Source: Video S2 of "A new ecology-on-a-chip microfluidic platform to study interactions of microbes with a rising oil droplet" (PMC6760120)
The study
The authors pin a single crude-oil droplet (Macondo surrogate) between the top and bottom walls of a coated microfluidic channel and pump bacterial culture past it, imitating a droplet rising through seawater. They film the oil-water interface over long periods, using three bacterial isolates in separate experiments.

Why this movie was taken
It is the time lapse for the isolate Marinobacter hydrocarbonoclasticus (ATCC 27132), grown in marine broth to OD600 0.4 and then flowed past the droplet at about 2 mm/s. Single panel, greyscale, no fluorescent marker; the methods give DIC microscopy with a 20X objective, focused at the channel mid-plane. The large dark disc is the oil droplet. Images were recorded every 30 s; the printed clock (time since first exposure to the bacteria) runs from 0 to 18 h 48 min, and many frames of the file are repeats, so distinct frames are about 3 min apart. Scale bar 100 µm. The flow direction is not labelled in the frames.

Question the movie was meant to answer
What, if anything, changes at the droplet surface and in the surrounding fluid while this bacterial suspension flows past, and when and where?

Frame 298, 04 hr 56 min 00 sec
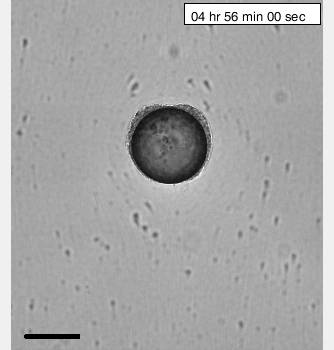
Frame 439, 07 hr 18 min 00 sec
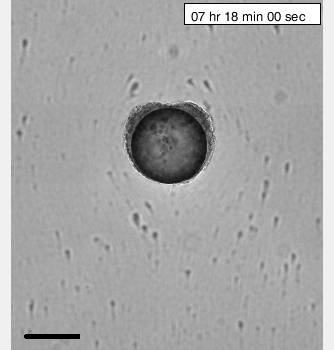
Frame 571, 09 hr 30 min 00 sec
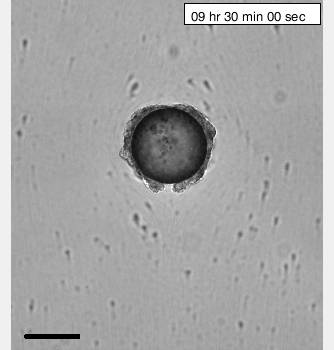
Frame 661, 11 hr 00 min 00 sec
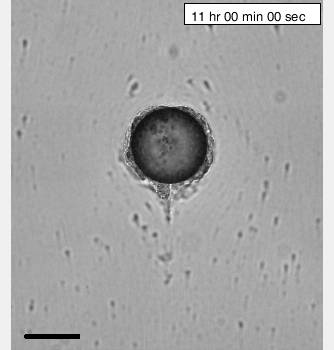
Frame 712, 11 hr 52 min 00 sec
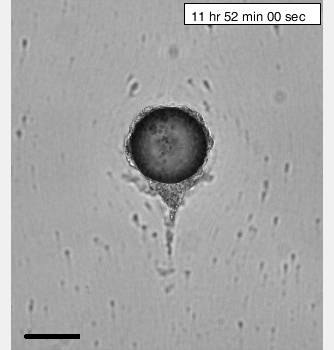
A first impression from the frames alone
The biofilm switches from slow creep to fast sliding on both sides within about the same hour. Frames: for more than 7 h the coat thickens while its grains creep at about 0.1-0.3 µm/min. From about 7 h 48 min both lobes bulge at the equator, and by 8 h 36 min lumps sit on both rear flanks. By 9 h 30 min clumps flank the rear pole, moving at roughly 1-2 µm/min. No visible landing or detachment comes first, and the oil outline is unchanged. Near-simultaneous onset on two separated flanks points to a shared trigger. Inference: drag on the lobes passes a yield stress, the bond to the oil weakens (surfactant, loss of adhesion, ageing of the interfacial film), or the flow changed. Thickness alone does not explain it, because a coat of similar thickness creeps slowly at 4 h 56 min and fast near 10 h. The background describes no such transition.

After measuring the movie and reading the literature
Oil-drop biofilm creeps, then flows tenfold faster
In one movie of one oil droplet, a bacterial coat barely creeps for about seven hours, then over the next one to two hours speeds up roughly six- to twentyfold on both sides and flows to the rear, later settling at an intermediate speed; the cause is untested.

Untested first: there is one Marinobacter droplet, no flow record and no mechanical measurement, so the cause of what follows is open.

For about seven hours the bacterial coat thickens on the front shoulders of the oil drop and hardly moves. It then starts to travel rearward on both sides, as the first reader saw. Unwrapped around the drop, grain tracks are nearly flat until about frame 430 and steep by 480-500. In the layer 7-14 µm above the oil all six sectors measured speed up, by 6 to 21 times. Midpoints are frame 456 on the left and 460 on the right, the same within error. The clock, wall debris, focus and brightness show no break, and the oil interior reads near zero.

Two corrections matter. The change takes roughly 80-140 min, so it is an acceleration rather than a snap, and a sigmoid fits better than one exponential. And it is not whole-coat sliding: near the oil the coat moves at under half the speed of the layer above in 6 of 6 sectors. The base does speed up too. I first thought yielding began outside and moved inward; the direct test was mixed, 4 of 6 sectors, and I withdraw that. The fast phase is also temporary: later speeds are 0.33-0.55 µm/min in 6 of 6 sectors.

My preferred inference, at about 45%, is that the coat yields or softens under drag, because speed at a fixed height rises far more than thickness does. Mirror-image load and age would explain shared timing. The main rival is a change in flow: in some sectors all heights speed up alike, and a weak streak measure dips slightly around then. Brief image jolts fall in the window, but similar ones earlier lead to nothing. Failure of the still rear coat, which the front overrides, is also possible.

The paper says that this film is malleable, continually flows to the rear and sloughs, without any slow phase, acceleration or later slowing; Fig. 4 shows only 1 h and 164 h, and the supplement adds legends only. In S3 a Pseudomonas coat slows as it thickens, and S1 has no comparable coat. The nearest paper opened reports slow then accelerating creep in bacterial streamers. What remains new is this measured event on an oil drop, in one droplet.

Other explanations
1. Flow or pump change: about 25%, not excluded. For: both sides accelerate together; in some sectors all heights scale alike; left streak correlation (vertical, 4 px) dips from about 0.16 to 0.10 at frames 411-471, then recovers. Against: gradual over 1.5-2 h; no step in brightness or debris position; ratio falls in 4 of 6 sectors. The streak proxy was never shown to detect a known flow change, so its lack of a step proves little.

2. Weakened bond to the oil as whole-coat slip: about 10%. Against: base moves at under half of mid speed in 6 of 6 sectors. Base speed does rise, so slip may contribute.

3. Rear coat acting as a buttress that fails, with the front overriding it: about 10%. For: lumps form at the advancing front and pass over still rear coat.

4. Growing drag on thicker, protruding lobes: about 7% alone; may be what brings the coat to yield.

5. Splice, focus or drift artefact: under 3%. Brief whole-image disturbances at 441-445, 481-485 and 529-533 fall within the event, but similar ones at 229, 259 and 297-299 precede no speed-up.

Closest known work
Nearest opened: PMC4997318 (passages): bacterial-floc streamers in steady creeping flow show rapid, then slower near-constant creep, then acceleration to failure, with limited mass accretion, in two strains. Same: delayed acceleration under steady flow. Different: stretched filaments on pillars, ending in necking. Left as new: a measured speed-up of a coat on an oil drop, on both flanks together, followed by partial slowing, in one droplet.

PMC6760120 (opened; source): continual rearward flow and sloughing of this film, no transition.
PMC8352988 (passages opened): simulated soft biofilms migrate faster in shear; no delayed yielding in passages read.
PMC7062730 (passages opened): same platform, streamers on drops; no matching account found by keyword.
PMC10933735 (abstract only): modelled gels with slowing, minimum, then accelerating creep to failure.
PMC5736630 (abstract only): elastic P. aeruginosa films at a hexadecane-water interface.

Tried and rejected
Rejected: splices and clock jumps, drift, focus or brightness change, single exponential speed-up, whole-coat plug slip. Withdrawn after the extra test: my earlier reading that yielding starts outside and works inward (only 4 of 6 sectors; a check: overlapping onsets). Not decisive: streak proxy for flow. Failed or weak: polar wall-debris control gave no valid vectors; right base-layer onset fit is poorly determined, width 335 min; first thickness mask included wall debris on the right shoulder, and the replacement is still noisy on the shoulders. Fast-phase vectors are sparser and noisier, with one spurious negative bin in an early run.

